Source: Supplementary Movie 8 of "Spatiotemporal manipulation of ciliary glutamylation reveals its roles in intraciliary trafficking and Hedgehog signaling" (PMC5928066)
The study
The authors work on primary cilia of cultured mouse NIH3T3 fibroblasts. They use a chemically inducible system to bring a tubulin-deglutamylating enzyme onto the axoneme, the microtubule core of the cilium, and test what this does to the cilium and to transport inside it.

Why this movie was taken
To see whether a fluorescently tagged motor subunit can be used to study kinesin motors in living cilia. The cells stably express Neon-Kif3B (green), a tagged motor subunit of the kinesin-2 complex. Cells are serum-starved for 24 h to induce cilia. The text cites this movie before the enzyme experiments on Kif3B, so the cilium is probably untreated, but this is not certain. There is a single panel with one green channel. Which end is the base is not labelled. The methods give one image every 200 ms for 30 s; the file has 181 frames, so the exact timing of this movie is unsure. The length of the white scale bar is not known.

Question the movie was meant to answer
Where is the Neon-Kif3B signal in the cilium, and how does it behave over time, if it changes at all?

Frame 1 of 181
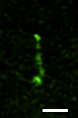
A serum-starved fibroblast has built a primary cilium, and the tagged Kif3B shows where one of its transport motors is. Kif3B pairs with Kif3A and the adaptor KAP3 to form heterotrimeric kinesin-2. From other work, this motor gathers with intraflagellar transport (IFT) trains at the basal body, then walks along the axoneme's microtubules toward their plus ends at the tip, carrying material such as tubulin. Dynein-2 drives the trains back. Polyglutamate chains on axonemal tubulin may tune how the motor engages its track, which is why the authors want a living readout of kinesin-2 before stripping those chains away.

In this cilium, Neon-Kif3B is concentrated at both ends and spread unevenly along the shaft between them, with several dimmer patches separated by weak gaps. The larger, slightly offset end pool is probably the base, where motors wait to enter, and the smaller, compact one the tip, where they arrive and unload; no base marker confirms this. The shaft patches could be motors on trains in transit, but stalled clusters, or parts of the shaft leaving focus, would look similar. A single frame cannot tell these apart or give direction, so the next frames must show whether the patches travel.

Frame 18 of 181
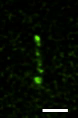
Kinesin-2 is held in two lasting pools at the ends of the cilium, while the motors between them are redistributed much faster. The presumed base and tip keep strong Neon-Kif3B signal throughout, whereas the shaft patches merge, part and split within a few frames, about 3.4 s in all if the 200 ms interval applies. A weak zone in the tip-side half of the shaft lasts for several frames. Two separate spots then stand out near the base, and by now there is a string of small spots, one of them in that weak zone.

This argues against all the shaft patches being stalled clusters. The latest change would fit IFT trains carrying kinesin-2 toward the tip, but I can't match each spot between frames, and retrograde return or diffusing motors could also contribute. Small focus changes and the low signal could mimic some of the splitting, so direction and speed remain open. The steady end pools could still be exchanging motors, which total brightness would not reveal.

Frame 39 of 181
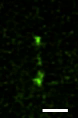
Kinesin-2 keeps redistributing along the shaft, and the cilium now offers a first, tentative sign of movement toward the presumed tip. Early in the interval, a Neon-Kif3B spot in the tip-side half appears closer to the tip pool, which then has a short tail extending back along the shaft. If this is one spot, it crossed roughly a fifth of the cilium in about 1.4 s (at 200 ms per frame), as expected for a motor-driven anterograde train. Another small spot was already beside the tip pool, however, so the identity is uncertain.

Motors then spread into a faint, nearly continuous line. The shaft ends with a mid-shaft patch between two weak zones and a lobe joined to the base pool. That lobe could be motors gathering to enter, or a retrograde train returning; a nearby spot had earlier shifted slightly baseward. Both end pools persist while their outlines flicker, so the shape changes alone don't show loading or unloading.

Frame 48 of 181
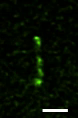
Kinesin-2 becomes more abundant in the base-side half of the cilium over about 1.8 s (at 200 ms per frame), while the tip-side part of the shaft stays nearly empty. Between the base pool and mid-shaft, Neon-Kif3B first breaks into a string of small spots, then settles into two stronger patches. The lobe that was joined to the base is now a separate patch, but has hardly moved until a small tipward shift at the very end. That argues against a train returning into the base; motors pausing just past the entry zone is my guess.

The mid-shaft patch's brightest part also edges tipward late on, as a slow anterograde train would, although merging with a neighbouring spot could produce the same shift. The gain could reflect newly admitted motors or the shaft coming into better focus. The tip pool, now two adjoining spots, shows no clear arrival, since motors are never seen crossing the persistent gap beside it.

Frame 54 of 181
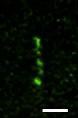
Kinesin-2 now occupies part of the tip-side shaft that had been nearly empty, and the change looks more like motors leaving the presumed tip than arriving there. Over about 1.2 s (at 200 ms per frame), Neon-Kif3B extends from the tip pool toward the base. A small spot then stands apart from this tail, and it or its successor lies slightly farther baseward at the end. The tail's leading edge covers roughly a fifth of the cilium, mostly in the last four intervals.

Retrograde return is the simplest reading: in some other cilia dynein-2 carries kinesin-2 back, while in others the motor diffuses. I can't tell which might apply here, and motors crossing from mid-shaft through a faint link seen early on could also have seeded the tail.

The mid-shaft and near-base patches join and separate without net travel, so the earlier tipward shift was not sustained and is weak evidence for an anterograde train. Both end pools persist.

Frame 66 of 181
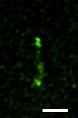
Kinesin-2 does not continue down the shaft from the presumed tip, which weakens my retrograde reading of the previous interval. The separate Neon-Kif3B spot is no longer distinct almost at once; the tail persists for about 2 s (at 200 ms per frame), then shortens into a compact, two-lobed tip pool. Motors may have rejoined that pool, but detachment or a small focus change would also shorten the tail.

In the base-side half, motors repeatedly form a continuous band and then separate spots. Late on, the band's tipward edge draws back toward the base by less than a tenth of the cilium, while a faint thread appears across the tip-side gap. Retrograde movement could shift the edge this way, but so could motors spreading by diffusion or spots on different trains fading and merging. The thread shows that the gap is not always empty, without revealing which way motors cross it. Both end pools persist, so kinesin-2's overall distribution is more stable than its pattern along the shaft.

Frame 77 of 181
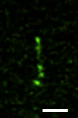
A group of kinesin-2 begins to separate from the presumed tip and move toward the base, the clearest change over about 2.2 s (at 200 ms per frame). The inner Neon-Kif3B lobe of the tip pool starts close beside the outer one and lies about 16% of the way from tip to base by the end, a shift of nearly a tenth of the cilium made mostly in small steps the same way. The outer lobe keeps its place, so drift of the whole cilium doesn't explain it. A slow retrograde train would move like this; motors spreading from the tip by diffusion would more likely blur than travel as a group. Ahead of this lobe a fainter spot shows only briefly, and by the end a faint tail reaches well into the former gap; no spot can be followed across the rest of it.

In the base-side half, motors blur into a band joined to the base, then separate into two spots close to where two patches stood early in the interval. This recurrence suggests, as a guess, that some motors pause or cluster at preferred places while others exchange around them; earlier flicker therefore says less against stalled clusters than I implied.

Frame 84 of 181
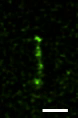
Kinesin-2 becomes more abundant in the tip-side half of the shaft and scarcer near the base over about 1.4 s (at 200 ms per frame), and the former gap is now bridged by motors. The Neon-Kif3B patch next to the presumed base fades early, while the mid-shaft patch stays in place and dims only late. That stability fits motors held or pausing there.

Two opposite movements could have filled the gap. The patch just below the tip pool drifts baseward by roughly a tenth of the cilium and separates from the pool, as slow retrograde return would. Late on, a spot tipward of mid-shaft lies closer to the tip in each successive frame, then appears to join that patch, as an anterograde train would. This step covers about a seventh of the cilium in 0.4 s. If the cilium is a typical 3–4 µm, that is faster than kinesin-2 transport usually is in mammalian cilia, so separate spots brightening in turn is at least as likely. Both end pools persist.

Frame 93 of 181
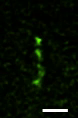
Kinesin-2 refills the base-side half of the cilium over about 1.8 s (at 200 ms per frame), while the patch nearest the presumed tip stops travelling. That Neon-Kif3B patch changes shape but stays in place throughout, so the slow baseward drift I described before did not continue. This looks more like motors held or pausing there than a train in steady retrograde transport.

The weak zone above the base first gains a faint, broad signal, then a patch stretching from mid-shaft, which finally joins the base pool. Newly admitted motors could fill it this way, but so could motors spreading from mid-shaft or this region coming into better focus, as no spot is seen leaving the base.

Near the tip, motors briefly bridge the pool and the held patch, and a distinct spot stands out between them. The bridge then clears as the tip pool thickens baseward to about where the spot was. The spot may have merged with the pool, but that alone doesn't demonstrate anterograde arrival.

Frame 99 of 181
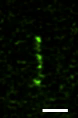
Kinesin-2 near the presumed tip moves baseward again, so the patch I described as held was more likely pausing. Over about 1.2 s (at 200 ms per frame), this Neon-Kif3B patch shifts by roughly a tenth of the cilium while both end pools keep their places, so whole-cilium drift doesn't explain it. The small steps mostly run the same way, which suits a slow retrograde train better than the earlier flicker did. If the cilium is 3–4 µm long, the speed is about 0.3 µm/s, plausible for dynein-2-driven return. A cluster gaining motors on its baseward side could look similar.

Behind the patch, faint signal comes and goes, then fills the gap to the tip pool; motors may be trailing out of that pool, but none can be followed. In the base-side half, the broad band thins and a compact spot brightens near mid-shaft, close to where spots stood before. That again fits a favoured pausing site, not a train newly arrived from the base.

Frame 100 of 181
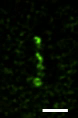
Kinesin-2 shows no clear net transport over this single interval (about 0.2 s at 200 ms per frame); it mainly changes how it is grouped along the shaft. The Neon-Kif3B patch I read as a slow retrograde train stretches into two joined lobes, one slightly tipward and one slightly baseward of its former peak. This neither extends nor rules out that movement: at about 0.3 µm/s, a train would advance only some 0.06 µm, less than the flicker here.

The compact mid-shaft spot dims and spreads into two weak lobes without leaving its place. A pausing cluster could be loosening, but noise or slight defocus could do the same. The faint motors bridging the gap below the tip pool are mostly lost from view, so they can't be counted as a stream leaving it. The base pool looks rounder and split, probably too brief and noisy a change to reveal basal-body structure or motors entering.

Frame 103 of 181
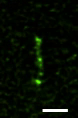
Kinesin-2 fills the gap below the presumed tip over about 0.6 s (at 200 ms per frame), while its main shaft cluster edges a little farther toward the base. The patch I read as a retrograde train sharpens into one compact Neon-Kif3B spot about 4% of the cilium farther baseward. In so short a time that is about the pace of its earlier shift, so slow return remains the simplest reading, although resolving from two lobes into one spot could account for part of the step.

The patch's tipward lobe fades as a separate spot appears in the gap, and signal then links the patch to the tip pool. The lobe could have run tipward as an anterograde train, but the tip pool grew a faint tail just beforehand, so motors leaving the tip explain the spot equally well.

In the base-side half, the mid-shaft and near-base spots blur into a faint trail, then reappear almost exactly where they were. This strengthens the guess of favoured pausing sites, though brief defocus of held motors would look the same. The base pool is compact again, so its split shape was indeed transient.

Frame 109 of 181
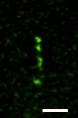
Kinesin-2 gathers into a new, distinct cluster in the tip-side shaft, while the mid-shaft cluster stops travelling. Faint Neon-Kif3B in the former gap first thickens about a quarter of the way from tip to base. It brightens for a moment into a streak joined to the tip pool, then resolves within 0.4 s (at 200 ms per frame) into a strong spot near that same place. Motors leaving the tip may have fed this cluster, but motors already there could also have condensed or come into focus; no spot is seen travelling in from either end.

The patch I had read as a retrograde train keeps its tipward edge in place and merges with its baseward neighbour into one elongated cluster, so slow return did not continue. The near-base spot fades almost completely and the base pool weakens. Motors could have left that region, yet a slight tilt of the cilium could also dim the base side as the tip side sharpens.

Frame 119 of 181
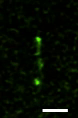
Kinesin-2 on the tip side runs into the presumed tip while the mid-shaft cluster edges toward the base again, so motors appear to move both ways within about 2 s (at 200 ms per frame). The compact Neon-Kif3B cluster starts about a fifth of the way from tip to base, shifts tipward over the next few frames, and joins the tip pool within about 0.8 s. In a 3–4 µm cilium that is roughly 0.4–0.5 µm/s, close to the 0.45 µm/s of tagged KIF3B in kidney-cell cilia (PMC4171540), so an anterograde train is the simplest reading. Spots brightening in turn remain possible.

The mid-shaft cluster splits, condenses and dims as its centre shifts baseward by nearly a tenth of the cilium, so its stop looks like a pause in slow retrograde return. Its two lobes fading unequally could exaggerate the shift.

Behind the arriving cluster, a faint tail reaches from the tip and ends about a third of the way to the base; its motors could have come from either side. The base pool brightens within 0.4 s, whereas the shaft just above it stays nearly empty. A tilt of the cilium therefore explains that continued scarcity less well than I suggested, and gives no sign of a strong new train entering.

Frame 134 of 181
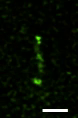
Kinesin-2 makes another apparent run toward the presumed tip early in this 3 s interval (at 200 ms per frame), then forms two shaft groups. The Neon-Kif3B spot at the end of the tail, about a third of the way from tip to base, lies closer to the tip over the next second and reaches about 17%. In a 3–4 µm cilium that is about 0.45–0.6 µm/s, again as expected of an anterograde kinesin-2 train. It is lost just short of the tip pool, so arrival is not seen, and the signal is weak enough that neighbouring spots brightening in turn could mimic it.

A second group stays behind at about a third of the way and shifts unsteadily to about 40% by the end. This could be slow retrograde return, but the steps reverse and the movement is short. The other group stands about two-thirds of the way down, condenses there, then weakens as its centre lies slightly tipward, so it looks more like motors held or pausing than a train crossing the shaft.

Motors briefly link the two groups midway through, and faint signal also reaches toward the base, then thins. Exchange between groups would fit, but nothing shows direction. Both end pools persist, and the base pool broadens as its outline flickers.

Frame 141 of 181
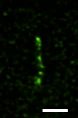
Kinesin-2 keeps its two shaft groups for another 1.4 s or so (at 200 ms per frame), with the tipward one working its way baseward, and a third group forms above the presumed base. The tipward Neon-Kif3B patch first wavers toward the tip, then moves baseward by nearly a tenth of the cilium over the last second and ends about 44% of the way from tip to base. It stood near a third of the way in the previous interval, so there is a slow net shift beneath the back-and-forth, as a retrograde train with pauses would give. Motors rearranging within a cluster could still account for part of it. The other group, about 60% of the way down, stays put, which fits a pausing site.

Near the base, a faint spot lies progressively closer to the base pool early on and then joins it, as a returning train might. The step is short and dim, so a wandering patch could mimic it. A new spot then appears farther out, lies lower in the next frames, and ends compact and bright about four-fifths of the way down; no motors are seen leaving the base to supply it. The tip pool again grows a tail, now reaching about a quarter of the way down, without showing whether motors are arriving or leaving.

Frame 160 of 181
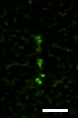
Kinesin-2 in the tipward shaft group continues toward the presumed base and then joins the other group, leaving one mid-shaft cluster and two end pools by the end of about 3.8 s (at 200 ms per frame). This Neon-Kif3B spot starts about 44% of the way from tip to base and lies near 57% some 1.8 s later, with small reversals on the way. In a 3–4 µm cilium that is about 0.2–0.3 µm/s. Counted from its earlier place near a third of the way, it has crossed about a quarter of the cilium in roughly 5 s, so slow, saltatory retrograde transport now fits better than a fixed docking site. The spot dims and pairs with its neighbours, so its identity is not certain throughout.

Once there it stops: the spots pair up and blur into one elongated patch, which ends compact a little over halfway down. Motors may pause in this part of the shaft.

Above the base, a spot comes and goes and ends close to where one stood earlier, with no sustained travel. The gap below the tip tail thins again, and no motors can be followed across it.

Late on, the base pool blurs while the tip stays sharp, then the base resolves into two spots as the tip dims. Motors could be redistributing at both ends, but a slight tilt through focus is likelier.

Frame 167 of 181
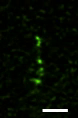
Kinesin-2 keeps its main shaft cluster just past mid-shaft for about 1.4 s (at 200 ms per frame), so the baseward movement that brought motors there has stopped, while weaker groups re-form between it and the presumed base. The main Neon-Kif3B cluster condenses, tilts and condenses again without net travel, and a fainter spot recurs about 85% of the way from tip to base, as motors pausing there would.

A third spot emerges nearly two-thirds of the way down, close to an earlier site, and ends slightly farther baseward. Slow retrograde return could explain this, but most of the shift comes in the last step, so motors regrouping are as likely. That a separate group forms here again supports recurring pause zones.

At the base, a lobe appears off the cilium's axis more than once, on the same side. It could be motors around the basal body, which mildly supports the base assignment. The tip pool lengthens at the end, without a traceable arrival.

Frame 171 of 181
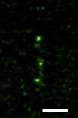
Kinesin-2 briefly appears in the tip-side gap and then closer to the presumed tip, a possible anterograde sequence over about 0.8 s (at 200 ms per frame). A Neon-Kif3B patch appears about 30% of the way from tip to base, nearly fades, sharpens slightly tipward, and is replaced by a patch about 15% down. Most of this shift comes in the last step, which in a 3–4 µm cilium would need 1.5–2 µm/s, too fast for usual mammalian kinesin-2. Faint signal already lay near the final position, so motors at two places brightening in turn are at least as likely as one train.

The mid-shaft cluster stretches, condenses tipward, then reappears farther baseward with faint signal left behind, as motors regrouping within a pause zone would. The near-base groups blur into a weak trail to the base, so they are not fixed clusters or have partly left focus. Both end pools persist; the tip's brief dimming shows no lasting loss.

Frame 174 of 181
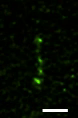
Kinesin-2 in the mid-shaft cluster shifts toward the presumed tip by roughly a tenth of the cilium over about 0.6 s (at 200 ms per frame), while neither end pool moves that way, so whole-cilium drift doesn't explain it. In a 3–4 µm cilium this would be about 0.5–0.6 µm/s, plausible for an anterograde train. The Neon-Kif3B cluster had a weaker tipward lobe from the start, however, so motors regrouping toward that side fit equally well, as earlier reversals here would suggest.

The faint patch below the tip doesn't continue tipward. The tip pool first thickens baseward, perhaps absorbing it, while another patch appears farther down and then wavers, adding no support for the anterograde sequence I proposed.

Above the base, the weak trail condenses in the last step into a spot about three-quarters of the way down, between earlier sites. Motors collecting in a pause zone is likely, with no spot seen leaving the base.

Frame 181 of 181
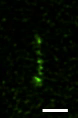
Kinesin-2 ends the movie as it began, held in pools at both ends of the cilium, while motors between them keep regrouping. The mid-shaft Neon-Kif3B cluster blurs out, returns at about its earlier place, then drifts slightly baseward over the last second (at 200 ms per frame), by less than a tenth of the cilium. The tipward shift I described last time therefore did not continue; motors pausing there fit better than an anterograde train.

The near-base spot spreads and condenses repeatedly, and finally two spots stand about 70% and 85% of the way from tip to base, near earlier sites. Recurring pause zones remain my guess, although defocus of held motors could mimic this. Below the tip, a patch reappears without a traceable path.

Overall, Neon-Kif3B reports lasting enrichment at both ends, dimmed by about a third since the start, probably mostly by bleaching. Between them, one group of motors travelled from beside the presumed tip to past mid-shaft in about 11 s with pauses, and a second followed part of the same route; a few quicker, shorter shifts ran toward the tip. The cilium thus shows motion consistent with two-way transport, slow toward the base. Which end is the base is still inferred, and exchange within the end pools remains invisible.

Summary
The fibroblast uses kinesin-2 (Kif3A/Kif3B with KAP3) to carry IFT trains and cargo from the ciliary base along axonemal microtubules to the tip, and dynein-2 returns the trains; this is known from other work. Here Neon-Kif3B marks the motor for about 36 s at 200 ms per frame, although the methods' 30 s makes the timing unsure.

Kinesin-2 stays enriched at both ends throughout; the pools dim by about a third and the shaft by about a quarter, probably mostly by bleaching. The larger, slightly offset pool is probably the base. Between the pools, many spots regroup within a second or so, but some groups travel. The tip-side shaft is nearly empty at about 8–9 s and receives tails next to the tip pool from about 10 s. From about 13 to 24 s a group leaves the tip pool's inner side and moves baseward to past mid-shaft, pausing about 30% and 45% of the way. A second group moves from about a third of the way to past mid-shaft between about 25 and 30 s. Short, quicker shifts toward the tip appear at about 3–5, 21–22 and 24–25 s. After 30 s the shaft spots mostly regroup in place.

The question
Neon-Kif3B lies along the cilium, strongest in two lasting end pools, with weaker, changing patches between them (frames 1, 66, 100, 141 and 181). It does change over time. The clearest behaviour is slow, saltatory movement from the presumed tip toward the base: about half the cilium over frames 66–120, and about a quarter over frames 125–151. The first averages about 5% of the cilium per second, or 0.15–0.2 µm/s if the cilium is 3–4 µm long. Both end pools keep their places, so drift doesn't explain it, and retrograde transport is the simplest reading. An untreated cilium in the study's IFT88 movie shows a similar baseward track. Shorter tipward runs (frames 17–24, 108–113 and 119–124) cover about 13–15% of the cilium per second, roughly 0.4–0.6 µm/s on the same assumption, and fit anterograde transport; tagged KIF3B moves at about 0.45 µm/s both ways in kidney-cell cilia (PMC4171540). These runs are brief and dim, so confidence in them is moderate to low. The tag therefore reports moving kinesin-2 in a living cilium. Polarity and absolute speed depend on the inferred base and unknown scale, and exchange within the pools is not established.

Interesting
First, the baseward group stays together for about 11 s, stopping and restarting. In *Chlamydomonas*, kinesin-2 leaves its train at the tip and diffuses back (PMC5662288), whereas here the motors seem to return as a group, perhaps as dynein-2 cargo. Confidence in the movement is high, in the mechanism moderate. Co-imaging IFT88 or dynein-2, or inhibiting dynein-2, would test this.

Second, groups slow or stop in the same parts of the shaft: 45–60% of the way from tip to base holds motors repeatedly, and spots recur near two-thirds and 85%. Trains may pause where the axoneme or its tubulin modifications change, or collide with trains coming the other way. Confidence is low to moderate, since defocused static clusters would look similar. Kymographs from several cilia, with later polyglutamylation staining, would test this.

Third, both end pools persist while motors leave and probably reach the tip. They could hold motors stably or exchange them continuously; total brightness cannot tell. Persistence is clear, turnover unknown. FRAP of each pool, with base and tip markers, would measure exchange and confirm polarity.

